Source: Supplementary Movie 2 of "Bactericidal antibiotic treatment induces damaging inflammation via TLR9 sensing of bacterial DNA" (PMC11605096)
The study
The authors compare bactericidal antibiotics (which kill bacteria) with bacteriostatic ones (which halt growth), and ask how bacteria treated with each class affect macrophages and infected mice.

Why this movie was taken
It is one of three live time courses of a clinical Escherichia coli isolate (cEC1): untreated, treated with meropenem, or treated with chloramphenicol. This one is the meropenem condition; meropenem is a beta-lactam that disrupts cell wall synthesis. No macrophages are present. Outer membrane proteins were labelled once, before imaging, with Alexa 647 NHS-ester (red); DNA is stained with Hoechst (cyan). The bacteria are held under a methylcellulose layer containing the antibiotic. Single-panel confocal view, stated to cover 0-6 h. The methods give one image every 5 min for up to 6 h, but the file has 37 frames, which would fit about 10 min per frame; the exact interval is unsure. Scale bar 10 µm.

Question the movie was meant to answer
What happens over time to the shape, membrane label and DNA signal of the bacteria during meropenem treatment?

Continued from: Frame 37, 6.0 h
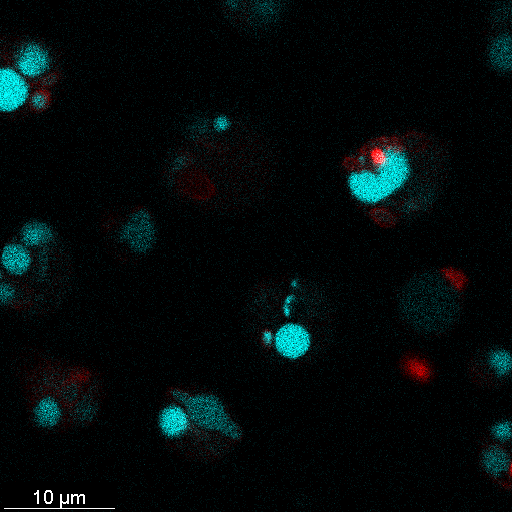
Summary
*E. coli* keeps its rod shape because a crosslinked peptidoglycan mesh resists turgor. Meropenem acylates the penicillin-binding proteins that crosslink new strands, while hydrolases continue cutting. The cells widened gradually from the first hour, before obvious shape change: the median width of Hoechst-stained bodies rose from about 0.96 µm at the start to 1.3 µm at 1.0 h, 1.8 µm at 2.8 h and 2.1 µm at 6.0 h. By 1.8 h many were lemon-shaped or globular, and by 2.8-3.5 h spheroplast-like bodies were common. From about 3 h, DNA-poor spaces appeared in several cells, probably enlarged periplasm or vacuole-like compartments. From about 4 h, cells in two groups lost Hoechst from their place, leaving rounded zones of faint label and diffuse Hoechst. One spheroplast reached about 5.5 µm with old label kept as a cap. From 5.5 h, several cells became compact and intensely stained, others shrank to small remnants within one step, and at 6.0 h a beaded strand replaced one bright cell. Failure was gradual and uneven, although rolling and focus changes obscured many individual fates. Times assume roughly 10 min per frame.

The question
Shape is clearest: rods at 0.0 h become lemon-shaped or globular at 1.8 h and mostly irregular or round by 3.5-5.3 h. Untreated cells stay rods of about 0.9-1.0 µm Hoechst width and chloramphenicol-treated cells keep rod shape, so the swelling goes with meropenem. NHS-ester label changes from outlines to caps and partial rims at 1.8 h, then faint remnants or patches; total label falls by about 64% here and 61% in untreated cells, but only 18% with chloramphenicol, so dilution by growth explains it better than bleaching. Hoechst rises early in both meropenem and untreated cells, so that rise is not a sign of damage. Later it becomes diverse: perforated or lobed around 3.5 h, fading in the largest sphere, intense in compact bodies by 5.5-6.0 h. Haze beside the cells rises more than twofold from 4.5 to 6.0 h and ends about twice that in untreated cells, consistent with DNA release but partly explicable by blur from cells out of section. Some untreated rods also stain intensely, and these markers do not measure viability.

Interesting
1. Old surface proteins stay in patches while spheroplasts expand, as in the capped sphere at 5.3-6.0 h. Outer membrane proteins are immobile in growing rods [PMC11912417]; here they may barely mix even without rod shape. I am moderately confident; a second-dye pulse with 3D imaging would separate old from new envelope.

2. DNA-poor spaces with faint label at 3.5-4.5 h may be swollen periplasm, meaning the inner membrane retracts before rupture. Widening alone would not predict it, since a wide MreB mutant has a slightly thinner periplasm [PMC12528386]. Confidence is low to moderate, because overlapping cells could mimic them. Inner-membrane and periplasmic fluorescent proteins would decide.

3. Cells fail unevenly: the capped sphere is unburst at 6.0 h while others collapse or stain intensely. Yet its Hoechst falls by about 70% from 4.2 to 6.0 h, when dilution would account for only about half, so it may be leaking slowly without bursting. In osmoprotective medium, clinical *E. coli* can survive meropenem as dividing wall-deficient forms [PMC9603335], so swelling alone need not mean death. A strongly labelled, DNA-poor body below it loses only about a fifth of its label after 1.0 h, so bleaching alone is unlikely to explain label loss elsewhere; it may have been non-growing or dead from the start. Propidium iodide, a membrane-potential dye and drug washout in single-cell traps, with z-stacks and DNase to test the haze, would settle these fates.

